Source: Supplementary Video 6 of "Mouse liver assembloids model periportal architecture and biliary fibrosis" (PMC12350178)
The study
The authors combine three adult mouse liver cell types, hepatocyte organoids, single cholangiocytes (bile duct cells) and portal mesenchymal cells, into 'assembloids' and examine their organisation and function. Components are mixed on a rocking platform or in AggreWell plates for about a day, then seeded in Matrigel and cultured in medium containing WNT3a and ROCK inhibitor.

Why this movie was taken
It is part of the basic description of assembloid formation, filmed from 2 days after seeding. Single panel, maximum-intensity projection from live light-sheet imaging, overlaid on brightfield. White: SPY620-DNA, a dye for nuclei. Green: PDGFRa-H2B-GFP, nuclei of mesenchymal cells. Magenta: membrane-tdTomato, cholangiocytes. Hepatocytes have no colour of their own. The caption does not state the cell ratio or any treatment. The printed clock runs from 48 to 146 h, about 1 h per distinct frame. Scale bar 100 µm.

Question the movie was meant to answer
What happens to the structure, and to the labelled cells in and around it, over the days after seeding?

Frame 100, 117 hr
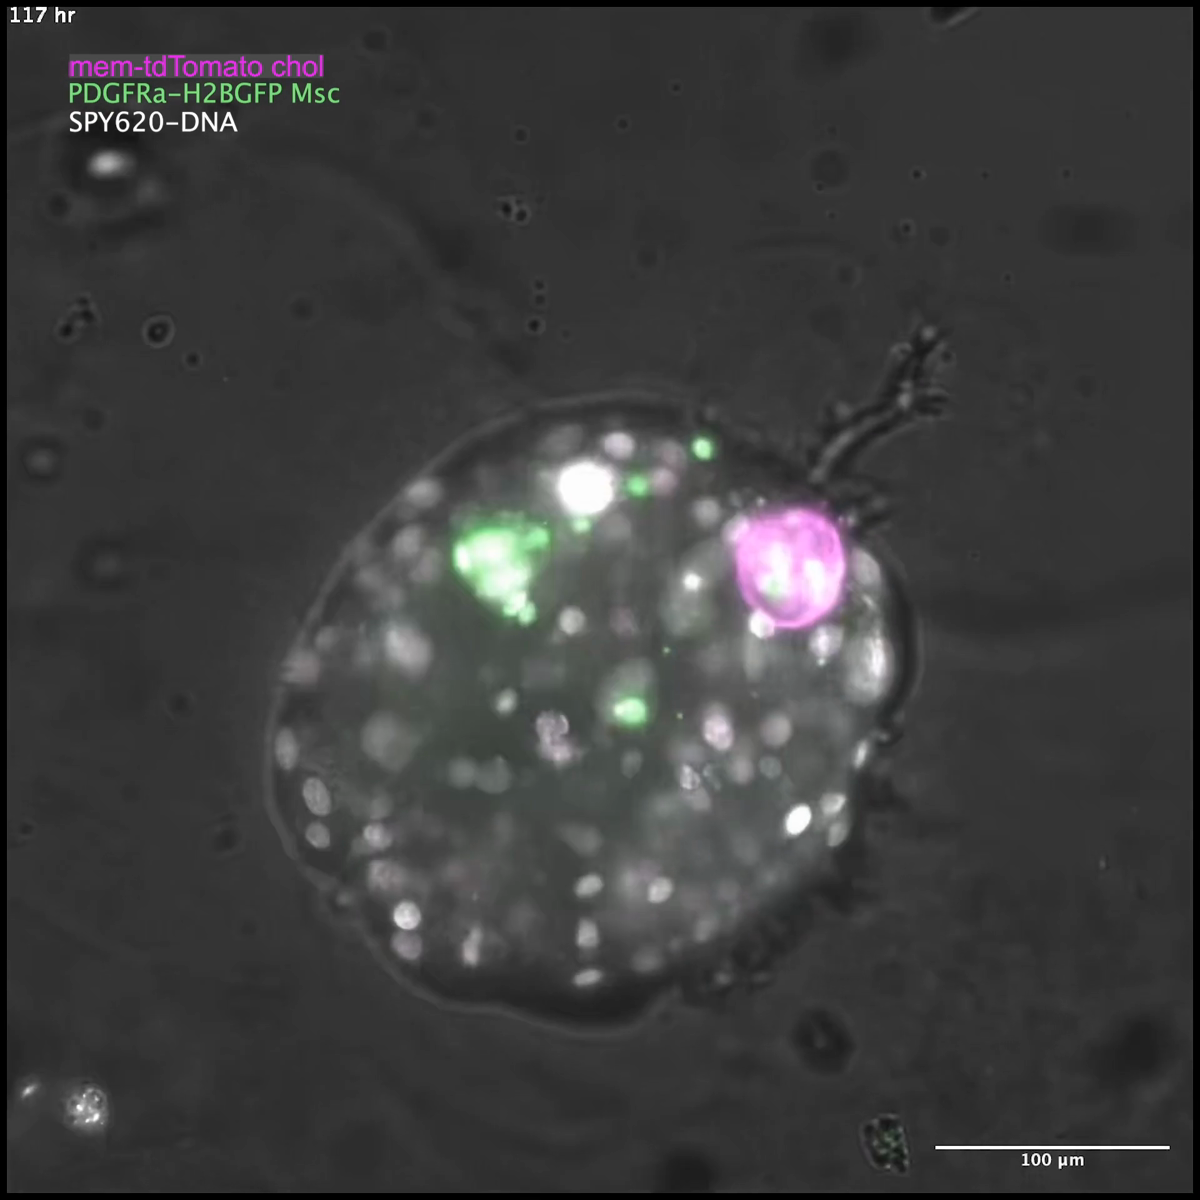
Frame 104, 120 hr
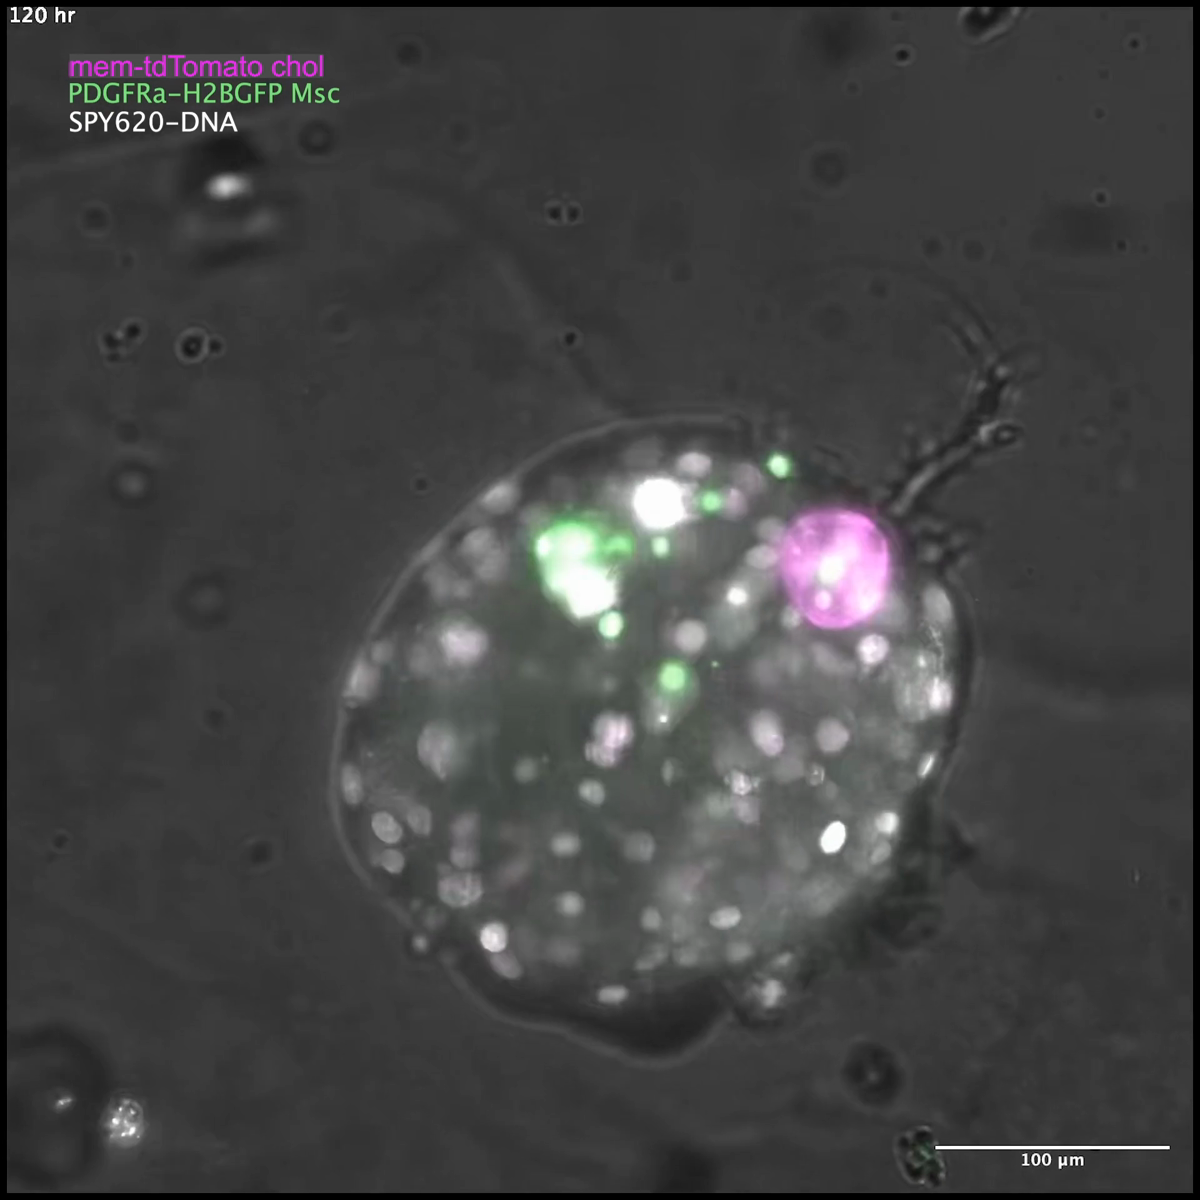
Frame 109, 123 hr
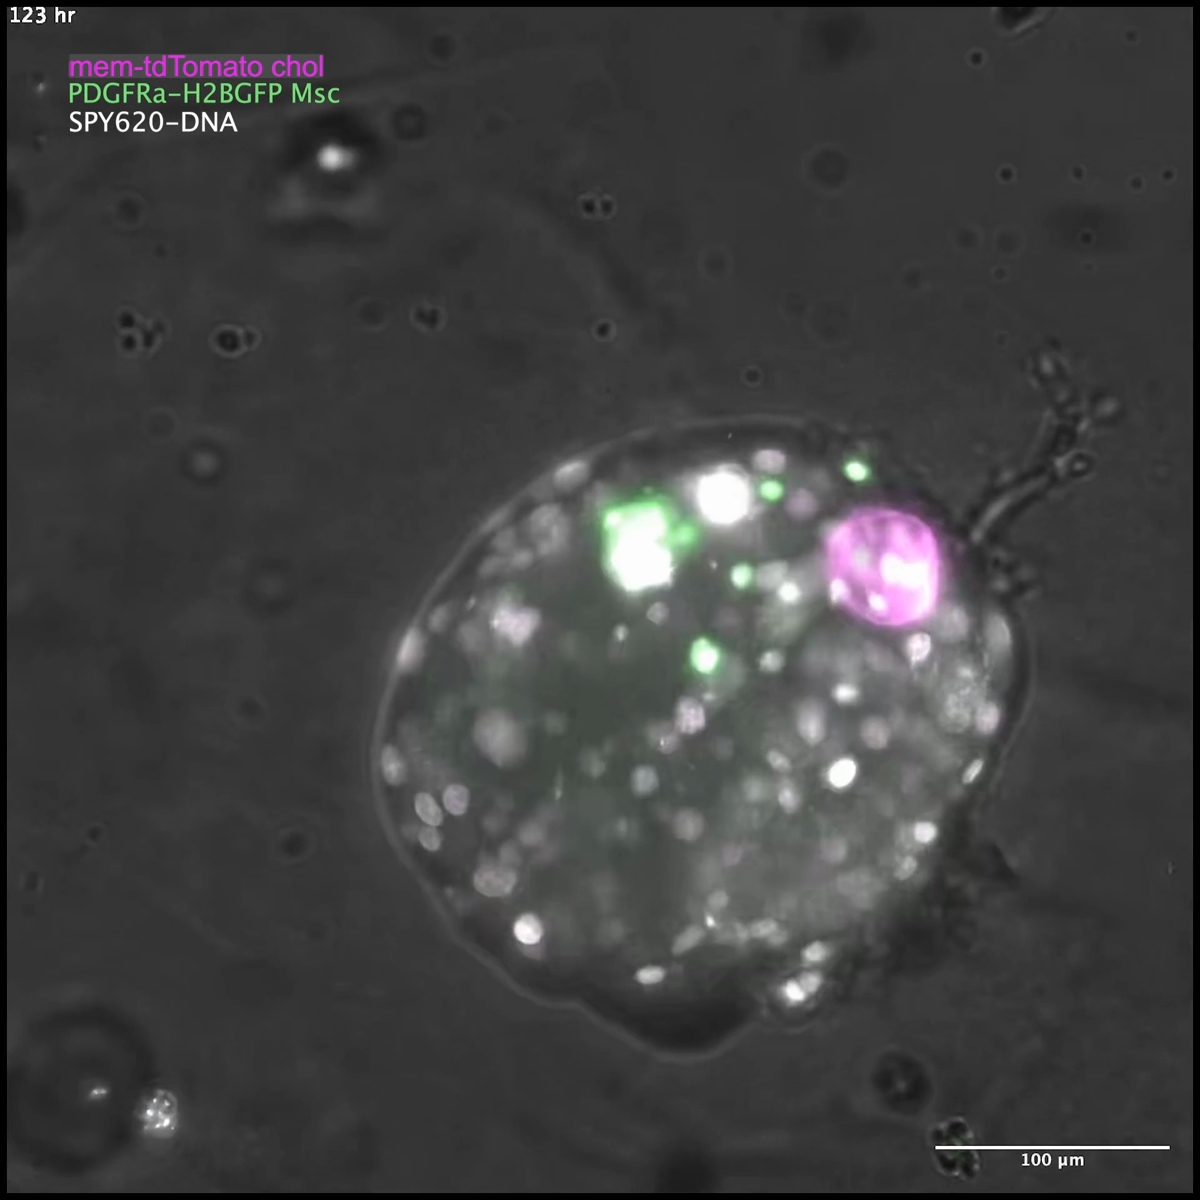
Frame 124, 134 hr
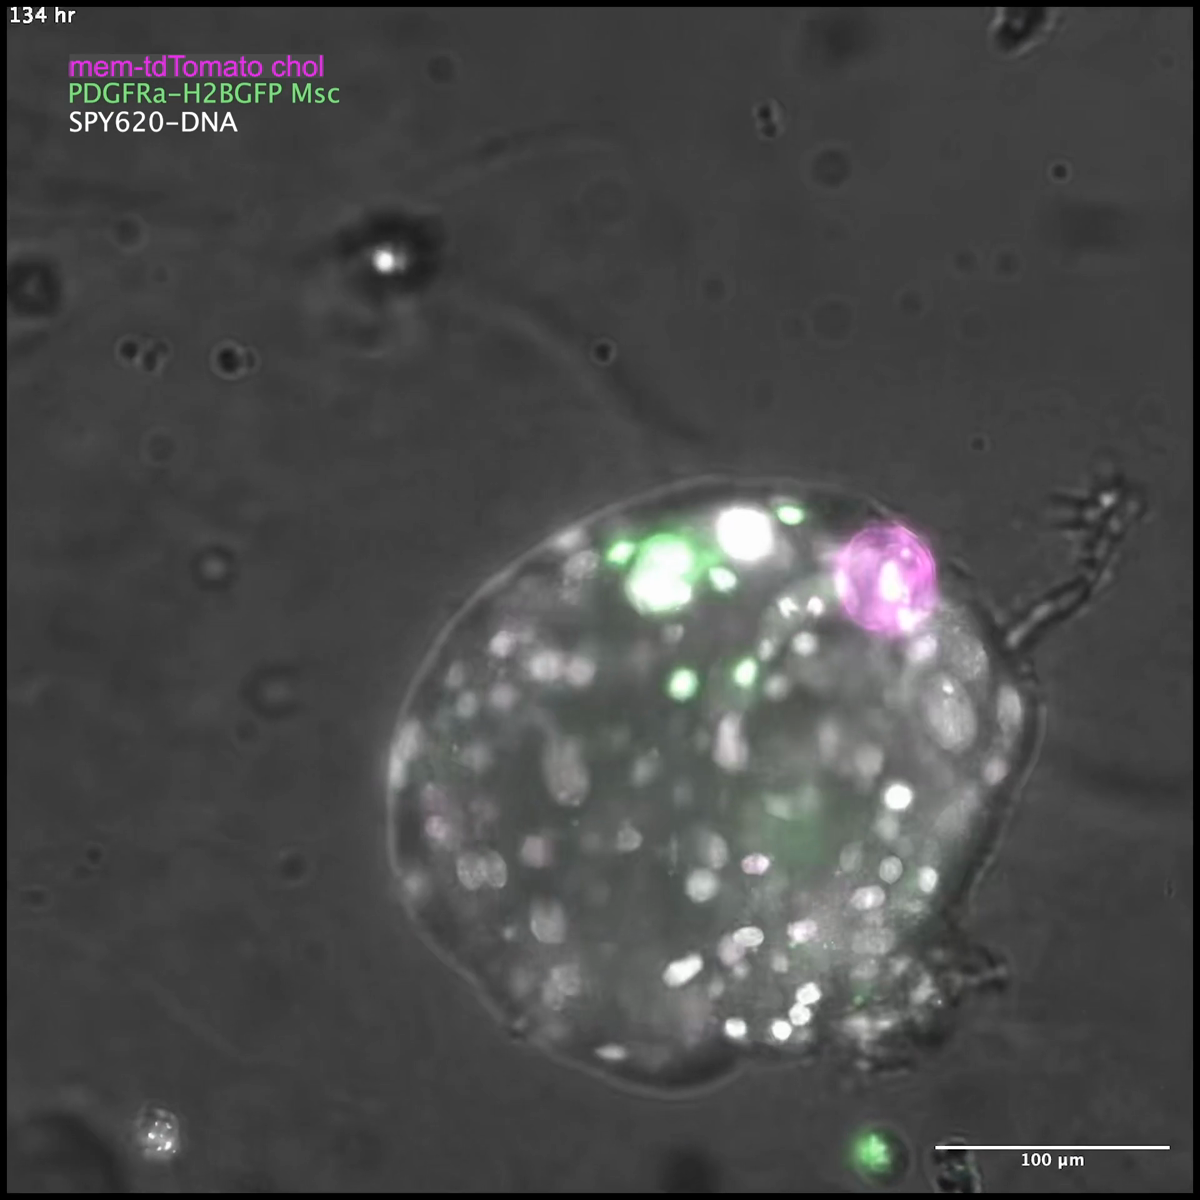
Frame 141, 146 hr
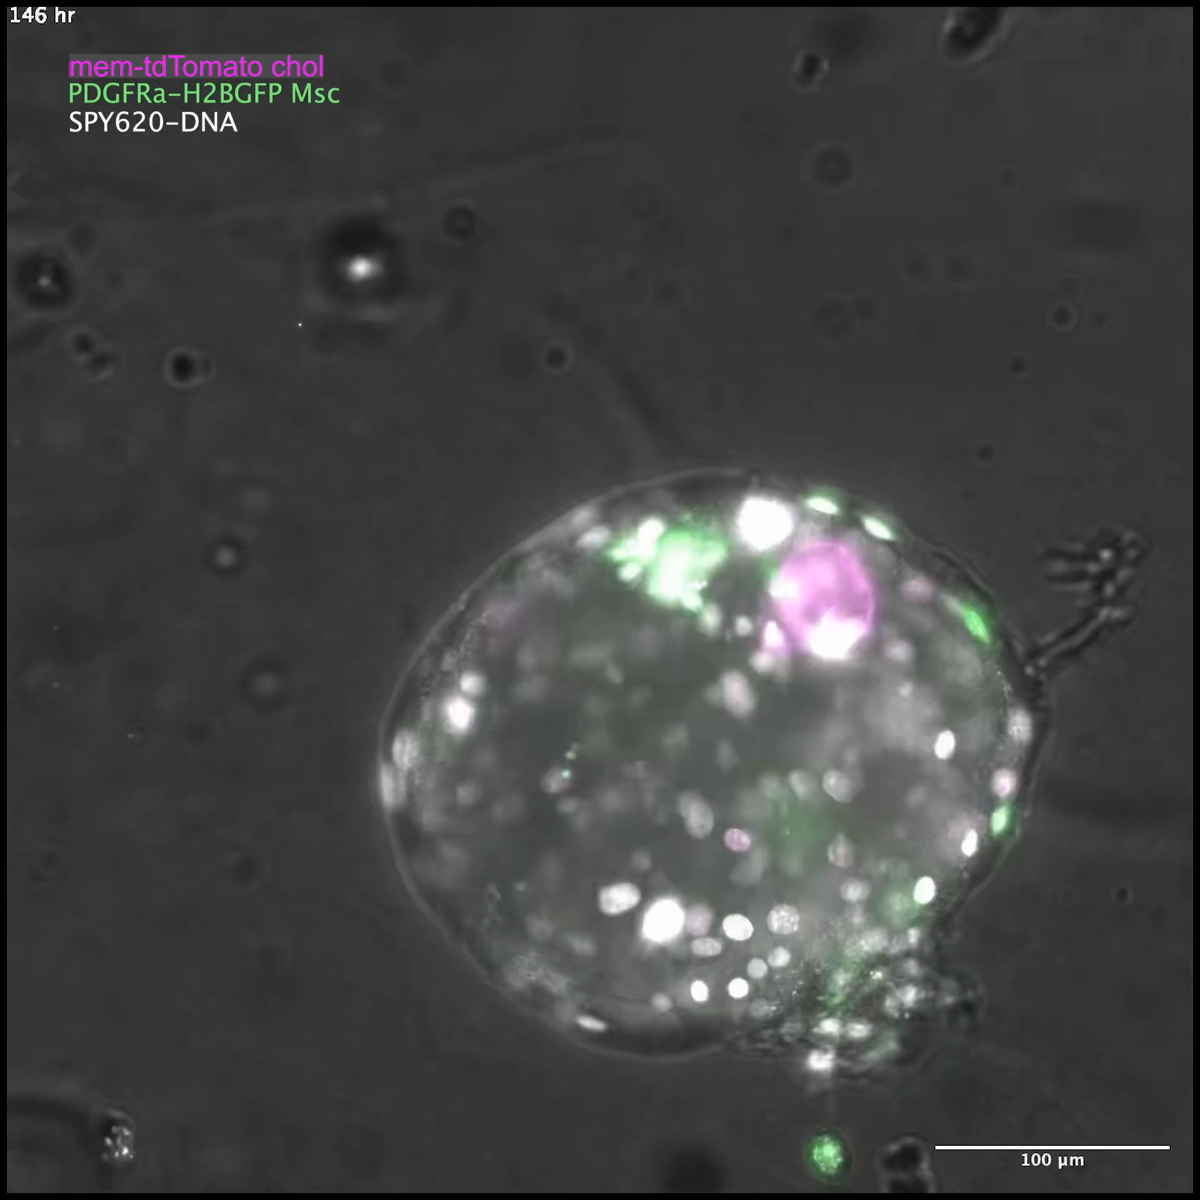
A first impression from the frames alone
Integrated cholangiocyte cyst swells with thinning membrane, then collapses within about an hour while keeping its tdTomato. Seen: the compact cholangiocyte body widens between 137 and 143 h while its tdTomato thins to a veil, and by 146 h it is small and dense again. My notes record a fall of almost a third in projected area within about an hour of 143 h, with unchanged summed tdTomato. That argues against simple loss of depth. Known: biliary cysts swell by apical secretion, and ductal organoids can collapse on mesenchymal contact. Inference: the captured cluster stays polarised and secretory, then vents its lumen after integration. If fluid leaves into the hepatocyte mass, this would be a candidate first luminal connection, although the movie shows no such connection.

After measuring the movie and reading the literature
Captured bile-duct cyst swells then suddenly deflates
A hollow ball of bile-duct cells taken up by one mini-liver slowly inflated and then deflated once within about an hour, and since a similar ball lying free in another movie also repeatedly shrank abruptly, the deflation is no evidence that the ball has connected to the liver tissue.

What is untested comes first. There is no z-stack, lumen dye or junction stain, so secretion, leak and the route of the fluid are inferred. Video 6 offers one captured cyst and one collapse.

That one event is real. The cyst, captured near 101-104 h, inflates from about 2030 µm² at 132 h to 3500 at 142 h while its membrane label thins and its nuclei spread. Between 143 and 144 h its area falls by about a third, the lumen disappears and the label becomes dense. Summed label falls 6-7% in that hour, and 20% from 142 to 146 h. The DNA-bright neighbour and the whole assembloid keep their size. Depth loss does occur earlier in this movie, but there the signal vanishes with the area. Rotation of a rigid body also fails: the widest dimension at 144 h (61 µm) is below the narrowest at 143 h (62 µm) and 142 h (64-66 µm), a narrow margin.

The interpretation splits. A captured body that keeps a lumen, fills it and empties it fits the pictures. That the emptying follows from integration, or is a first luminal connection, is not supported. In Video 7 one cholangiocyte cyst lies in the gel with no visible contact. It shows six abrupt area falls of more than 15% per hour and grows again after the first five. In the four events where the brightfield outline was measured it shrank in all four; a large lumen visibly disappears in two. The evidence is not uniform: summed label stays within 2% in only two of seven one-hour steps and changes by 11-26% in the others, and body orientation may contribute. It is enough to show that neither capture nor mesenchymal contact is needed for such a collapse in at least one cyst.

Mesenchymal contact could still have helped in Video 6: a green nucleus crosses the cyst's cap as it deflates, and the same laboratory reported collapse of contacted ductal organoids. A shared disturbance near 143 h is possible, but apart from that step the two movies barely correlate (r = 0.11).

The paper prints both cysts swollen at 143 h in Extended Data Fig. 7d without comment in the passages read. Fig. 3 and Extended Data Fig. 9 show connections but no deflation, and panel 9g shows a rim structure that is not connected. The nearest opened paper describes the same inflate-collapse-refill behaviour in pancreas and cholangiocarcinoma organoids. What is left is one example in a mouse cholangiocyte cyst after capture. A lumen dye imaged every few minutes would show where the fluid goes.

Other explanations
1. Collapse helped by mesenchymal contact, about 12%. For: a second green nucleus crosses the cyst's outer cap at 142-144 h; the same lab reported collapse of contacted ductal organoids (PMC8577825). Against: a mesenchymal nucleus was already beside the cyst hours before; the free cyst needs no visible contact. Untested here: 1 event.

2. Shared disturbance (medium, stage, temperature), about 10%. For: Video 7 falls at 142-143 h and Video 6 at 143-144 h; Extended Data Fig. 7d labels as 143 h a Video 7 state resembling the movie's 142 h frame, so the clocks may differ by one hour. Hourly changes correlate r = 0.41 at that one-hour offset (n = 40). Against: without that single step r = 0.11, and at 112-113 and 136-137 h Video 6 shows no fall over 1% within an hour; at 125-127 h it loses only 5-9% per hour. Same run not established.

3. Drainage into canaliculi, a first luminal connection, about 4%. For: the paper shows connections when ducts are incorporated. Against: not visible here; the free cyst does the same with nothing to connect to; the cyst sits near the rim, and Extended Data Fig. 9g shows a rim structure outside the hepatocytes marked not connected.

4. Rotation, depth loss or segmentation, about 4%. For: maximum projection and a real depth-loss episode earlier. Against: width test (narrow margin), retained signal, stable DNA-bright body and assembloid, visible loss of the veil.

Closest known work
Nearest, PMC7903752 (opened): mouse pancreas and human cholangiocarcinoma organoids inflate, suddenly collapse to about initial size and re-expand; frequent in mouse pancreas, sporadic in cholangiocarcinoma. Same: slow inflation, sudden fall, repetition, light-sheet. Differs: cell source; free organoids. Left as new: one mouse cholangiocyte cyst doing it once after capture by hepatocyte tissue.
PMC8577825 (opened): mouse ductal organoids touched by portal mesenchyme collapse, untouched ones grow. Same lab and cell types; differs in that collapse there is involution with cell loss, without hepatocytes.
PMC12350178 (source, opened): duct-canaliculus connections by staining and CLF; no collapse event.
PMC8185093 (abstract opening only): hepatocyte-cholangiocyte organoids with functional connection.
PMC9171199 (abstract opening only): forskolin swelling of gallbladder organoids.
PMC12893922 (keyword search inside, no match): human assembloids.

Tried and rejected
Depth loss as cause of the 143 h fall: rejected because signal is mostly kept. Rotation: rejected by widths, by a narrow margin. Pre-capture area dips at 64 and 75-79 h as earlier collapses: rejected, the brightfield outline stays large. An earlier post-capture collapse in Video 6: area falls gradually from about 2700 µm² near 120-122 h to 2032 at 132 h, too gradual to count. Synchrony between movies: not supported beyond one coincident step. Video 15: saturated; its single 28% step at 19-20 h may be segmentation. My first wording that the label is kept at every Video 7 collapse was too strong and is withdrawn.

